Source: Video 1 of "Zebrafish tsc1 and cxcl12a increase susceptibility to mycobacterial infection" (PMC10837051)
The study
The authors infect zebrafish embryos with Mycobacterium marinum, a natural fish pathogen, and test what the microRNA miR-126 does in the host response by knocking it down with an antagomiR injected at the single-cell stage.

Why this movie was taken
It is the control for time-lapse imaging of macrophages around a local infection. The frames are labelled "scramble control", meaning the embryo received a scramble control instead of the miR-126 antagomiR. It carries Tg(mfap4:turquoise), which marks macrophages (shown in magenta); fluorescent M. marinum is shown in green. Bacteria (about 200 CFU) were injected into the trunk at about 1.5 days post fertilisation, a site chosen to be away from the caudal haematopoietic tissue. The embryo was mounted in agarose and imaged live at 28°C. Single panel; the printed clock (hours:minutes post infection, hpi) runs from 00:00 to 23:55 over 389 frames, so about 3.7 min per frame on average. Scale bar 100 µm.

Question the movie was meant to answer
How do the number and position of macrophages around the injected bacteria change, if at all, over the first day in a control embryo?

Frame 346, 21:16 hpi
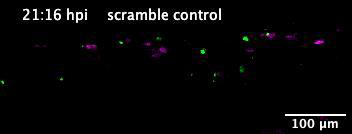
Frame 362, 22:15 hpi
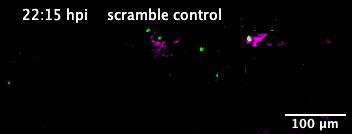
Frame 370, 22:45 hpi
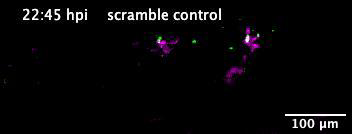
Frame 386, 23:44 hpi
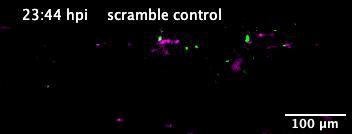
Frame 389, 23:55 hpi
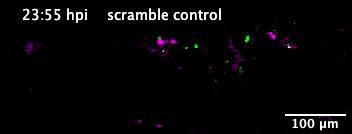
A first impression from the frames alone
Macrophages wrap the upper clump for nearly an hour and then release it. Seen: mfap4 signal reaches the clump by about 22:04, overlaps it at 22:15-22:45, still encloses part of it near 23:03, then slides to one side. By 23:44 only a rim is left, and at 23:55 the clump is bright and bare. Earlier macrophages stayed beside it for hours (about 05:21-12:12, 15:47-18:00) with the same outcome. Known: phagocytes can fail to close around targets that are too large, and mycobacterial clumps can resist uptake. Inference: this may be failed engulfment of an aggregate. Another possibility is that the clump already sits inside an unlabelled cell, so macrophages inspect that cell rather than free bacteria.

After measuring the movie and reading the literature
Macrophages cover a bacterial clump, then leave it
In one live zebrafish embryo, macrophages covered a small clump of bacteria for about 70 minutes in the flat image and then moved off, leaving a clump of about the same size in place; the movie cannot show whether they ever swallowed it.

What cannot be tested comes first. The movie has no depth data, no neutrophil label and no marker of sealed uptake, so why the macrophages left this clump is unknown.

What is seen is one complete event, in 1 of 5 clumps tracked across two movies. Near the end of the control movie, macrophage signal over the clump centre rises from about 45 to 199 and returns to 48, staying high from about 22:08 to 23:14, some 70 minutes. The cells arrive from the right, spread over the clump, then slip off as bands above, beside and below it. Coverage round the edge averages three quarters and is complete in only one frame, so the clump was mostly cupped. A clump of about 7-9 um stays behind with no fall in green signal (4933 before, 5983 after). Random places in the same frames never gave such a long overlap, and a bare neighbouring clump gave none, so chance crossing and colour bleed-through are poor explanations.

The same clump had earlier visitors: one beside it for hours around frames 90-190, others around it at about 258-290 with only 26 minutes of overlap. Other clumps do not match. The left clump gained macrophages and kept them to the end. In the knockdown movie a larger body, 16-17 um, was covered, uncovered at its centre and covered again, but its surroundings never cleared and no final departure is seen. I count that as a partial repeat.

Cause is inference. A cell lying above or below is not fully excluded, and the clump's small shift as the cells pull away is mostly shared by the whole image, so it does not prove touch. 'Too large to swallow' is weak for an 8 um object. The clump may lie in a neutrophil or a dead cell; in culture, M. tuberculosis aggregates kill the macrophages that swallow them and then grow in the dead cells.

The source paper plots total macrophage area, roughly flat in controls; the text found by keyword does not describe single contacts, and the reply to reviewers says only that the videos are as dynamic as expected. The nearest paper I opened reports that M. abscessus cords in zebrafish prevent phagocytosis by their size; many M. marinum also lie outside macrophages in ordinary embryos. What is left as new is the timing of one cover-and-leave around a small clump. I read it as real, familiar in kind, and unexplained.

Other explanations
(1) Clump inside an unlabelled cell (neutrophil, or dead or mfap4-low macrophage) that macrophages inspect: about 20%. For: compact, rounded, stationary for hours. Against: no direct sign; untested as neutrophils are unlabelled. (2) Macrophage passes above or below in projection: about 15%. For: widefield system, no depth data, displacement test inconclusive. Against: 70 min centred on the clump, contour round it, no match at random places. (3) True uptake then expulsion: about 5%. For: one frame with all sectors filled. Against: mostly incomplete coverage. (4) Artefact (bleed-through, compression): under 5%. The bare clump reads about 45 in magenta, so some bleed-through exists, but contact is four times that and the bare middle clump shows no event. Compression limits reading of rims and tiny white spots.

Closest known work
PMC5091842 (passages opened), the nearest: M. abscessus in zebrafish; its introduction states that large extracellular cords prevent phagocytosis because of size, and neutrophils crowd round cords. Same: zebrafish phagocytes meeting bacterial masses they do not take in. Differs: species, much larger cords. Left as new: the timed cover-and-leave of one small M. marinum clump. The primary cording paper PMC3956181 could not be opened. PMC8148013 (passages opened): only 36.5% of M. marinum inside macrophages at 48 h in controls, so bacteria outside labelled macrophages are ordinary. Differs: counts at set times, intravenous route. PMC5319838 (passages opened): M. tuberculosis aggregates are swallowed, kill human macrophages in culture and grow in the dead cells; supports the dead-cell rival. PMC4509513 (abstract only): granuloma macrophages engulf dying infected cells. PMC6746390 (abstract only): fungal conidia pass from neutrophils to macrophages in zebrafish.

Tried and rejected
Clump displacement as proof of contact: most of the jump at 376-378 is shared by the field. Cargo carried off: a macrophage to the right has whitish spots at 386-389, but its track does not clearly start at the clump and clump green does not fall; loss of a few bacteria would be missed. My first report called Video 2 a repeat of the same pattern; its ring never empties, so I now call it partial. Duplicate frames: none. First clump tracker was cut at row 40 and replaced in a check.

